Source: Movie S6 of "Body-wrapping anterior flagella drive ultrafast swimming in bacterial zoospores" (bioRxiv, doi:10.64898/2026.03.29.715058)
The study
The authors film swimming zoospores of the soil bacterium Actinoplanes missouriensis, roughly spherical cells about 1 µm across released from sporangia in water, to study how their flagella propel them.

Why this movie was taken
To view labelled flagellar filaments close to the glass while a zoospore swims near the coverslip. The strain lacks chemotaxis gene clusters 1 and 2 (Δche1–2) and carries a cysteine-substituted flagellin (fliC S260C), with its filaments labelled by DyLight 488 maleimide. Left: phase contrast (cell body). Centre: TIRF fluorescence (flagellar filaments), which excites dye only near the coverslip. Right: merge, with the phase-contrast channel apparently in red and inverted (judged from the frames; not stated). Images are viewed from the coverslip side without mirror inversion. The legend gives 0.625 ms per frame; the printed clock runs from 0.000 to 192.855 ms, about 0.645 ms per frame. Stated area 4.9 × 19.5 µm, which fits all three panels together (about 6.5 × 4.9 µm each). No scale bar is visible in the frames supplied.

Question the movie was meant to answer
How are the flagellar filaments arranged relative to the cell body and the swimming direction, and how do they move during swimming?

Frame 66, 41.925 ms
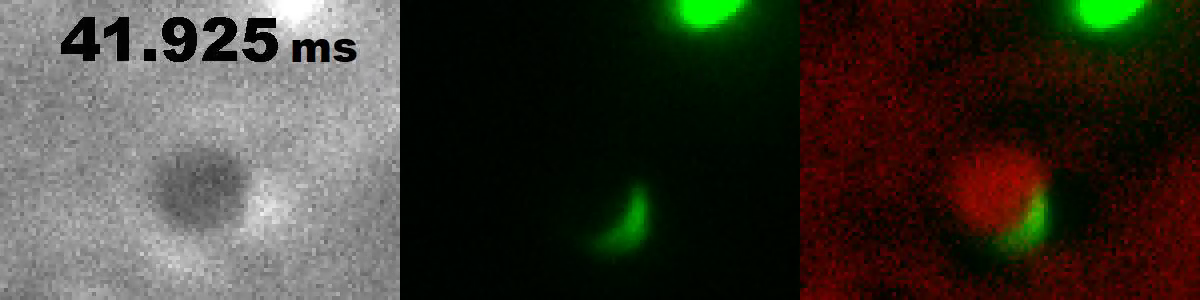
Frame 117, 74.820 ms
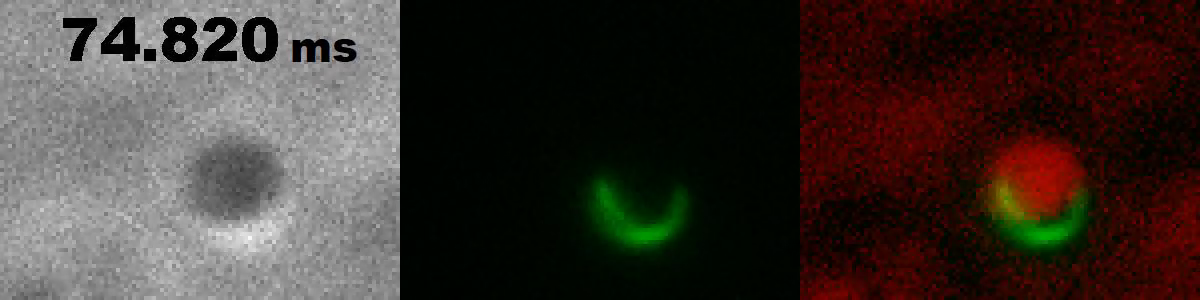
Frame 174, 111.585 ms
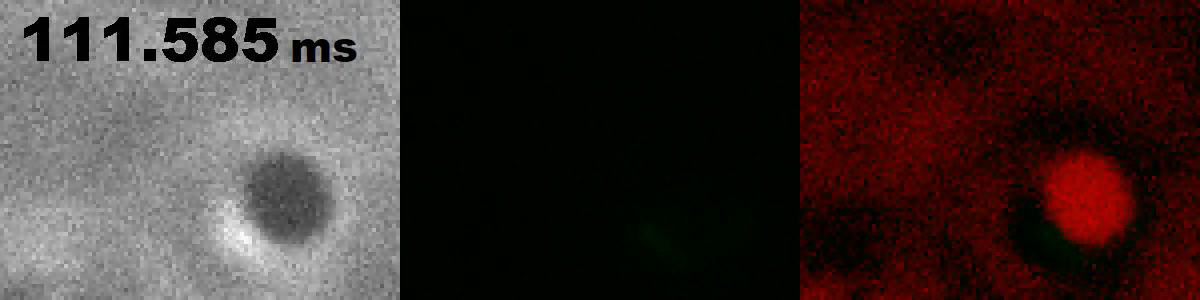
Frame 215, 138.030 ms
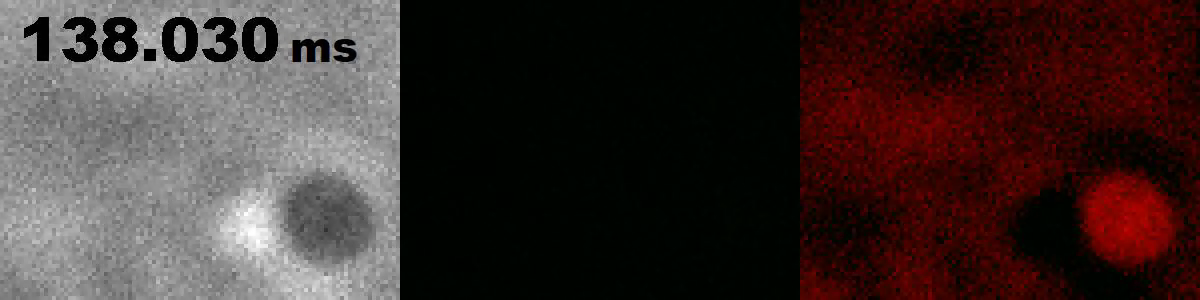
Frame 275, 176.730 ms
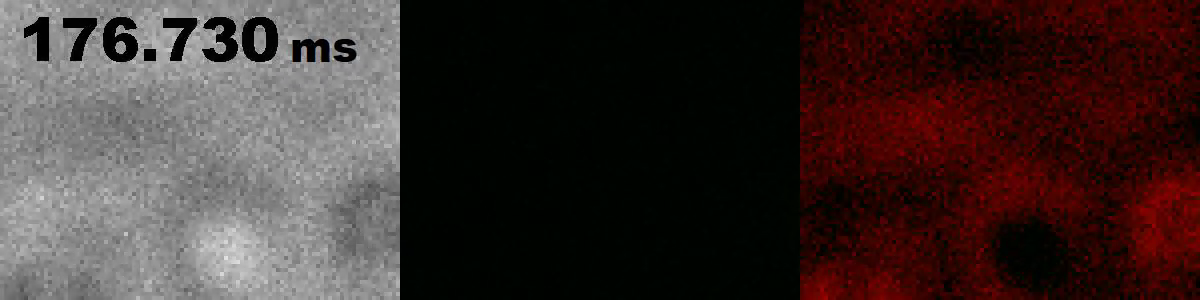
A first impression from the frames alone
An oblique band, weighted to the leading half, circles the body about 88 times per second with a right-handed slant and rearward sweep. The frames repeatedly show the band entering at the leading edge, crossing the near side obliquely, and leaving at the lower, rearward edge, then a dark phase. Seen from the coverslip, a strand slanting this way about an axis near the course is right-handed, and its sweep would push the cell forward. Established comparison from the notes: wrapped swimming in Pseudomonas putida uses a left-handed wrapped helix. A wrapped, front-weighted bundle as the ordinary mode of a spherical cell would differ from a trailing bundle. The band also bows outward at entry and the other way at exit, like a meridian on a turning globe. The real turning axis could therefore lie closer to the band itself and well off the course, which would weaken the handedness claim.

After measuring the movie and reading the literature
Right-handed flagellar bundle circles the zoospore's front
In the one cell that could be tested, a slanted bundle of flagella circles a round bacterial spore about 86 times a second, and eight of eight turns fit a right-handed arc best, as the paper says, but about an axis that does not quite match the direction of travel.

Zoospores of Actinoplanes missouriensis are round, so body shape marks no axis; the flagella must show it. In this TIRF movie of one cell, the labelled bundle lights up as it passes between cell and glass. The first reader saw an oblique band enter in front, cross and leave low, took it for a right-handed helix, and worried that it might be a meridian on a globe turning about another axis.

What could not be tested comes first: no three-dimensional imaging, no second TIRF cell, and no handle on motor sense or thrust.

The observation holds in 8 of 8 turns. The rate is about 86 Hz by the printed clock, which agrees with the Methods' 1,550 frames per second. At its brightest the band slants "" in all eight, and 58-82% of visible flux lies in the leading half. The slant is not fixed: within a turn it can pivot from "/" to "", and the sweep is sometimes more downward than rearward.

I fitted a rigid arc on a sphere with depth weighting. With equal bounds and effort, a right-handed arc beat both left-handed and untwisted arcs in 8 of 8 turns, although the meridian came close in the first. Mirrored images flipped the sign in 2 of 2. Synthetic movies were recovered in 3 of 4 free fits; the left-handed one needed the constrained run, so the comparison carries the claim.

The reader's worry is partly right. Fixing the axis to the course fits worse in 8 of 8 turns. The fitted axis lies 7-30° off course, and the body's once-per-turn orbit points the same way, 18-38° off. Both agree that tilt to the glass declines. They share one body track, and a cruder estimate from the band path scatters widely.

Movie S4 limits this: its two cells, at 85-103 µm/s, have axes within 10° of their course and much longer fitted arcs, with handedness unreadable. The offset may therefore belong to this slow cell near glass, moving about 23 µm/s against a species mean of 269 µm/s. Wall drag is a plausible, untested cause. Forward thrust follows from handedness plus rotation sense by inference only.

The main claim is the paper's own: Fig. 2f shows this movie, Fig. 2g gives -47 ± 8° in 13 cells, Fig. 2h draws the right-handed bundle, and the text calls wrapping constitutive. Left-handed wrapping in Pseudomonas putida is a real contrast. What remains mine is an axis-free check of handedness in one cell, and a caution that the plotted pitch is an angle to the course. It depends on a single-strand model, though strands visibly split, and on the authors' statement that images are not mirrored.

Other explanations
1. Meridian (no twist) on an axis near the band. For: bow reverses between entry and exit; in the last three turns its best axis does move towards the band (e.g. -51°). Against: worse than right-handed in 8 of 8 turns, but only slightly in the first (0.084 vs 0.071) and seventh (0.137 vs 0.112). Probability 0.12.
2. Right-handed helix exactly about the course, as the paper draws. Against: worse in 8 of 8 turns, narrowly in turn 121 (0.085 vs 0.073). For: same handedness, and S4 axes match the course within 10° in 3 of 3 segments. Probability for this cell 0.2.
3. Left-handed bundle. Worse in 8 of 8. Probability 0.03 unless images are mirrored.
4. Wall rolling or drag sets the course, and skews the wobble. For: the body steps forward as the band passes under it, at only 23 µm/s. Untested; compatible with the best explanation; probability that it contributes 0.6.
5. Display or frame artefact: excluded by a check for the band as a whole.

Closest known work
Nearest is the source preprint itself, 10.64898/2026.03.29.715058 (opened): same movie, same RH conclusion from 13 cells; it takes the swimming direction as helix axis.
PMC5711944 (opened, passages), Pseudomonas putida: wrapped bundle, flagellated pole leading; left-handed, clockwise, one slow mode of three. Differs in handedness, cell shape and being non-constitutive.
PMC7010408 (opened, passages), magnetotactic coccus MC-1: fast coccus on a double-helical path, explained by one pushing and one pulling bundle; no wrapped bundle.
PMC6158295 (not opened, abstract), Helicobacter suis: wrapped and extended bundles.
PMC7332011 (not opened, abstract), Campylobacter jejuni: two opposed flagella.
Left as new: only an axis-free check of handedness in one cell and the axis-course offset.

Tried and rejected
First body tracker jumped to background when the cell defocused; replaced by disc matching, checked by overlay. First left-handed fits escaped their bound and returned right-handed twists; rerun with penalties and then with matched bounds, budget and seed. Some tilted course fits did not fully converge (worse than untilted in turns 85, 139, 158, 179), so the better of the two is quoted. PCA of the band path gave axes from -19 to -77°, too scattered because band shape changes; it does not support the narrow fitted range. S4 handedness: RH vs LH loss 0.092/0.105, 0.066/0.072, 0.071/0.076, undecidable without depth weighting. My earlier general claim of a quarter-turn wrap is withdrawn. 88 Hz replaced by about 86 Hz.

